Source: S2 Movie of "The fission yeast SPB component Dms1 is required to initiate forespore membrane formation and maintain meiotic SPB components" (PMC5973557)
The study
The authors work on sporulation in the fission yeast Schizosaccharomyces pombe. During meiosis these cells normally build a new membrane inside the mother cell, the forespore membrane, which becomes the plasma membrane of the spores. The authors delete genes picked from earlier genome-wide studies of sporulation, including dms1, and examine meiosis and this membrane.

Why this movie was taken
It is the live-cell recording of the deletion mutant dms1Δ, paired with a wild-type movie (S1 Movie). Cells carry GFP-Psy1 (green), a forespore membrane marker, and mCherry-Atb2 (magenta), an alpha-tubulin that shows microtubules, including the spindle. Cells were mated and sporulated on SSA medium at 28°C, then filmed in a glass-bottom dish by fluorescence microscopy. Single merged panel, 23 frames; the printed clock runs from 0 to 44 min, so about 2 min per frame. No scale bar is visible in the frames shown. The paper does not say which cell in the field to follow.

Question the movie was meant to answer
In cells lacking dms1, how do the membrane marker and the microtubules behave over time during meiosis, compared with wild type?

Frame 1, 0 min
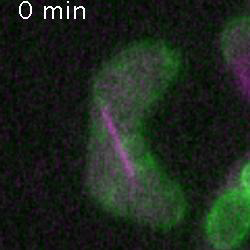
The cell being followed is a zygote, two fission yeast cells fused into one bent body, in which a diploid nucleus is going through meiosis. Two markers report on it. mCherry-Atb2 labels the microtubules, including the spindle that separates chromosomes. GFP-Psy1 labels a syntaxin-type fusion protein that normally sits in the plasma membrane and later moves to the forespore membrane. In wild type, known from other work, one spindle forms in meiosis I and two in meiosis II. During meiosis II the outer faces of the four spindle pole bodies nucleate cup-shaped membranes that grow by vesicle fusion, enclose the four nuclei and become the spore plasma membranes. The movie asks whether spindles and membranes still follow this programme without dms1.

At 0 min the zygote is most likely in anaphase of meiosis I, because Atb2 is gathered into a single long, thin bar across its middle, with no obvious cytoplasmic array. A second spindle out of focus cannot be strictly excluded. Psy1 is still faint along the cell edge and diffuse inside, with no cups or rings at the spindle ends, so forespore membrane assembly has not visibly begun. The brighter Psy1 outlines belong to neighbouring cells, whose stage cannot be judged here.

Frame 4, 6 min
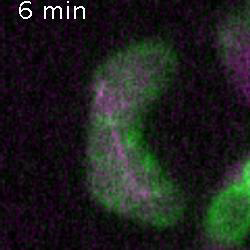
The zygote is finishing meiosis I: its spindle first stretches, then comes apart. Over the first 4 min the Atb2 bar lengthens and thins, as expected if antiparallel microtubules slide and grow to push the two sets of chromosomes apart. This supports the anaphase I reading. Most of the loss comes in the last 2 min, when only a faint middle segment remains, probably the overlap zone where bundled microtubules are most stable. The bar's rapid fading while the cell outline persists suggests depolymerisation, though loss of focus may contribute.

Atb2 now gathers weakly near both former spindle ends, with a short streak and a broader haze at the upper one. This could be tubulin released into the daughter nuclei or early microtubules at the spindle poles; two meiosis II spindles cannot yet be recognised. Psy1 has become patchier along the zygote's concave edge but forms no cups at the poles, so forespore membrane assembly is still not visible, as expected before meiosis II.

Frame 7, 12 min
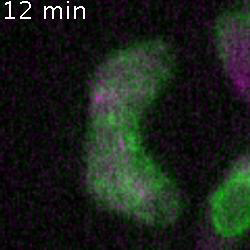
The zygote has passed into the short gap between the two meiotic divisions. It dismantles most of the meiosis I spindle: by 8 min the middle Atb2 segment is barely detectable and no long bar returns, which favours disassembly. A short Atb2 remnant shows again on the old spindle line at 12 min, however, so a stub of the overlap zone has probably survived and focus contributes to its earlier disappearance. No clear cytoplasmic microtubule array replaces the spindle. In fission yeast, other work shows that Mes1 blocks degradation of the cyclin Cdc13 here, allowing Cdc2 to be reactivated for meiosis II (PMC4735346).

Near the upper former spindle end, Atb2 gathers from a weak streak into a compact spot by 10–12 min, within a faint haze. This is probably tubulin at a spindle pole body, perhaps a very short meiosis II spindle forming. The lower end has only a weak, intermittent signal, so two new spindles cannot be claimed.

Psy1 stays at the cell edge and in small internal patches, one persisting near the bend, perhaps secretory or endosomal membrane. No cups appear, so no membrane defect can be judged yet.

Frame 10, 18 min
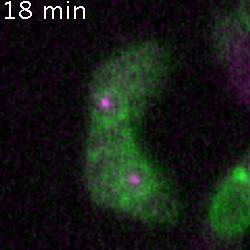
The zygote has entered meiosis II and is building a spindle in each of its two nuclei. Near the lower former spindle end, Atb2 gathers into a short streak at 14 min, then a compact spot at 16 min. The upper spot persists, and both are clearly brighter by 18 min. This supports the earlier guess that the upper spot was a nascent spindle. Each spot lies in a small zone with little Psy1, probably the nucleus. Atb2 haze around the upper spot thins as the spot brightens, as if free tubulin were being incorporated into microtubules. The spots' compactness fits short spindles before anaphase II, although a spindle seen end-on would also look round.

Psy1 fades along the concave edge and becomes more diffuse inside. In wild type, Psy1 leaves the plasma membrane around this stage for the forespore membrane, so relocation may be starting, though focus could contribute. No cups flank the spindles yet, which is too early to call a defect.

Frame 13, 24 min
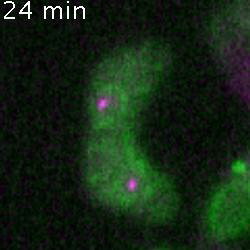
The zygote is holding both meiosis II spindles short, most likely in prometaphase or metaphase II. Both Atb2 spots stay compact and nearly in place through 24 min, and neither draws out into a bar, so anaphase II has not visibly begun. The lower spindle brightens and catches up with the upper one, as if it were still adding microtubules after its later start. Its slight change from a broad to an upright shape is close to the resolution limit, but could be a small turn of the spindle. In other fission yeast work, opposing motor forces keep spindle length steady while sister kinetochores attach to opposite poles.

Psy1 is partly diffuse and partly gathered in an uneven, weak rim around the darker zone that holds each spindle, probably membrane or vesicles collecting around the nucleus. A short band brightens again on the concave side at 24 min, but around the whole outline Psy1 stays low relative to the interior, at about 0.7 compared with 0.9 at the start, so it has probably been leaving the plasma membrane.

No cup is resolved beside either spindle. In the wild-type movie, Psy1 already forms a bright cap at each short spindle about 6 min after the compact spots appear, and arcs normally form before anaphase II (PMC7712896). The lack of such caps here is therefore the first sign of a membrane defect, although small crescents could be lost in the rim.

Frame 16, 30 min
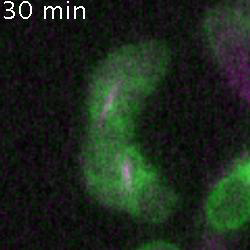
The zygote now enters anaphase II in both nuclei. The spindles are still compact at 26 min, become short bars by 28 min and by 30 min are more than twice their apparent metaphase length, so the switch from holding to elongating is fast. The two bars are nearly equal in length, the upper one slightly longer and thinner. Atb2 dims as each bar extends, as expected if antiparallel microtubules slide apart and a similar amount of polymer spreads over more length. In other fission yeast work, APC/C activation leads to cleavage of the remaining centromeric cohesin at this point. The near-synchrony fits a shared cytoplasmic trigger, and this mutant can evidently start the second division.

Psy1 gathers into brighter, irregular patches beside the spindles, most strongly between the lower one and the concave edge. They may be early or misplaced forespore membrane, though a focus change could sharpen them. In the wild-type movie each nucleus is already wrapped in a bright, nearly continuous Psy1 outline when its spindle begins to elongate. Nothing comparable surrounds either spindle here, which makes a membrane assembly defect more likely.

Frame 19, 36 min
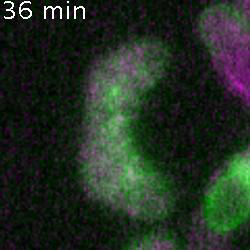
The zygote stretches both anaphase II spindles until they overlap side by side at the cell's bend, then takes them apart. At 32 min both Atb2 bars are long and thin, the upper one running from its arm to the convex side. By 34 min they are breaking up, yet Atb2 from the upper spindle lies farther up its arm. Atb2 from the lower spindle lies up at the bend, beside where the upper spindle's inner half had been. At 36 min three Atb2 remnants lie on the lower spindle's line, at the bend, in the middle and near the arm's end, as expected for two poles and a last overlap zone. If so, this spindle has reached nearly half the cell's length, against about a third in the wild-type movie, where the two spindles stay apart. In other work, dms1Δ meiosis II spindles were too long and met in the cell centre in about 20% of cells (PMC5788524). Falling CDK activity probably ends the elongation. Atb2 also becomes a haze through the cytoplasm, but neighbouring cells look brighter too, so its rise cannot be measured.

Psy1 collects into uneven patches: a compact one in the upper arm, weak at 32 min and clear from 34 min, a fainter one at the bend from 34 min, and a broad one in the lower arm. The upper patch lies along the middle of the upper spindle rather than at a pole. In the wild-type movie, four closed-looking rings are present about 6 min after elongation starts. No such set is resolved here, so nuclear division has probably outrun membrane assembly.

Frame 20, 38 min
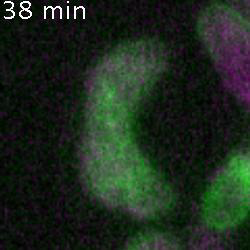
The zygote has left meiosis II without visibly enclosing its nuclei. No Atb2 bar returns at 38 min, which supports true spindle disassembly, and no cytoplasmic microtubule array has clearly regrown. The Atb2 haze is weaker than at 36 min, but a neighbouring cell also dims in this channel, so this need not mean tubulin is being lost.

Psy1 becomes more evenly spread through the bend and lower arm. The compact patch in the upper arm persists but is less intense, and the bright patch in the lower arm gives way to a broad, mottled signal. Psy1 may be dispersing among small vesicles or irregular membranes instead of being built into growing sheets, though a slight focus change could produce the same blur. Closed rings around four nuclei, expected in wild type about now, are still not resolved, so a failure of membrane assembly remains the likelier reading.

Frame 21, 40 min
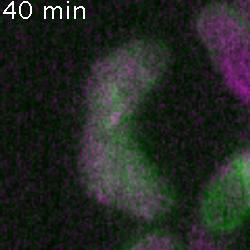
The zygote stays in its post-meiotic state: no Atb2 bar has returned, and its tubulin remains mostly a haze through both arms, so the spindles have not been rebuilt. One compact Atb2 spot stands out near the bend, below the remaining Psy1 patch. It lies where a spot marked the inner end of the fading lower spindle at 36 min, and a weak signal was still there at 38 min. It is therefore more likely tubulin left at a spindle pole body, or a stub of the old spindle, than new microtubule growth. A weaker spot lies at the convex edge of the lower arm and cannot be assigned.

Psy1 is dimmer throughout the zygote and keeps only a faint patch in the upper arm and a weak band along the concave side. Neighbouring cells also shift from Psy1 toward Atb2 signal, so imaging probably contributes and loss of the protein cannot be inferred. This also weakens my suggestion at 38 min that Psy1 was dispersing. Rings around nuclei are still unresolved, which continues to favour failed forespore membrane assembly, although in this dim frame their absence adds little.

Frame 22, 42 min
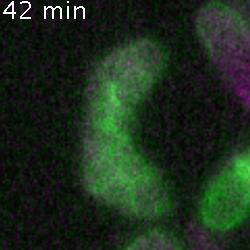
The zygote keeps its Psy1 on internal membrane without shaping it into spore-sized compartments. Psy1 is again bright through the bend and lower arm, and neighbouring cells recover in the same frame, so the dimming at 40 min was mainly imaging, not protein loss. The patch in the upper arm has been clear since 34 min and now looks like a short, irregular streak. The fainter, rounder patch at the bend, also first seen at 34 min, stands out again where the lower spindle's inner end came to lie. Such persistence suggests real membrane accumulations, perhaps clustered vesicles or small, misshapen forespore membranes that stopped expanding. A membrane sheet seen edge-on is also possible.

The Atb2 spots of 40 min are no longer detectable, which gives no support to microtubule regrowth there, and no spindle has returned. With Psy1 bright again, the lack of four rings about 6 min after spindle disassembly is more informative, and favours defective membrane assembly although both rounds of spindle elongation took place.

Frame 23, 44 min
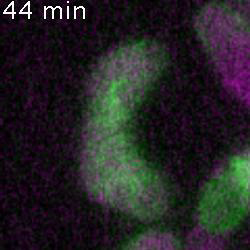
The zygote ends the movie with both rounds of spindle elongation over but no recognisable spore membranes. No Atb2 spindle has returned. The stronger Atb2 haze is shared by neighbouring cells and the background, so it is not evidence of new tubulin or microtubules.

Psy1 stays in the irregular streak in the upper arm, now present for about 10 min without growing into a ring. The rounder patch at the bend, followed on and off for about 8 min, has softened into diffuse signal, so it was probably not a stable compartment. The lower arm keeps only mottled Psy1. The cell therefore still has membrane carrying Psy1, but seems unable to organise it around its nuclei.

Other work places Dms1 at the spindle pole bodies during meiosis II, finds Spo15 as its partner, and shows Spo15 largely lost from its normal place in dms1Δ cells (PMC5788524). Spo15 belongs to the pole body layer from which forespore membranes start, so failed initiation is the likeliest explanation. Poor later expansion would also fit, because some Spo15 remains at the poles in that work. One blurred cell cannot separate them, and chromosome segregation was not labelled directly.

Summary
In fission yeast meiosis, spindles separate the chromosomes twice. In wild type, the meiosis II spindle pole bodies also start the forespore membranes, which grow by vesicle fusion and enclose the four nuclei. This dms1Δ zygote carries out the spindle part of that programme. At 0 min Atb2 marks one long bar, probably the anaphase I spindle, which lengthens to 4 min and has mostly disassembled by 8 min, with a short remnant at 12 min. Two compact meiosis II spindles then form, the upper visible by 10–12 min and the lower by 14–16 min. Both stay short until 26 min and elongate from 28 min. By 34–36 min their inner halves overlap at the cell's bend as they disassemble, probably because CDK activity falls. Psy1 shifts from the edge to the interior by about 16 min, forms weak rims around the nuclei and then irregular patches by 30 min. No set of four cups or rings is resolved. One uneven streak in the upper arm lasts from 34 to 44 min.

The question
Microtubules still build one spindle and then two, and both meiosis II spindles elongate and come apart (0, 18, 30 and 36 min), so gross spindle progression survives. Their final arrangement probably does not: they overlap in the middle, whereas in the wild-type movie they stay apart. The membranes differ most. In wild type, Psy1 caps both short meiosis II spindles within about 6 min, wraps each nucleus before anaphase II and forms four rings about 6 min after elongation starts. Here no caps appear at 16–26 min, no wrapping at 28–30 min and no rings by 44 min, about 8 min after the spindles disappear. This favours defective forespore membrane assembly, with failed initiation most likely: in other work Dms1 sits at meiosis II spindle pole bodies and is needed to localise Spo15 (PMC5788524). The movie cannot exclude initiation followed by poor growth, because small crescents may be lost in its blur and the dim 40 min frame adds little. Chromosomes are unlabelled, and each movie follows one cell.

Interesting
1. The lower meiosis II spindle seems to keep lengthening as it fades: Atb2 remnants at 36 min span nearly half the cell, against about a third for wild-type spindles. Overlong, overlapping spindles are reported in some dms1Δ cells (PMC5788524). Without forespore membranes, nothing may hold the inner nuclei apart, or the pole bodies may fail to limit elongation. Confidence is moderate, because the remnants are faint. Filming pole bodies with Atb2 in dms1Δ and in a mutant lacking forespore membranes but retaining Dms1 would separate these.

2. Psy1's lasting streak lies near the middle of the former upper anaphase II spindle, not at a pole, while a fainter patch at the bend lies where the lower spindle's inner end came to rest. The first is more easily clustered vesicles or detached membrane; the second could be a membrane stalled at a pole. Confidence is low to moderate. Imaging Psy1 with pole body and leading-edge (Meu14) markers in z-stacks, plus electron microscopy, would distinguish these.

3. Psy1's edge-to-interior ratio falls from about 0.9 to 0.65–0.7, in the mutant by 16 min and in wild type by 52 min, both when meiosis II spindles are short. Its departure from the plasma membrane may therefore not need successful membrane assembly. Confidence is moderate, since focus also affects the ratio. Measuring it in z-stacks, with endocytosis blocked or intact, would test this.

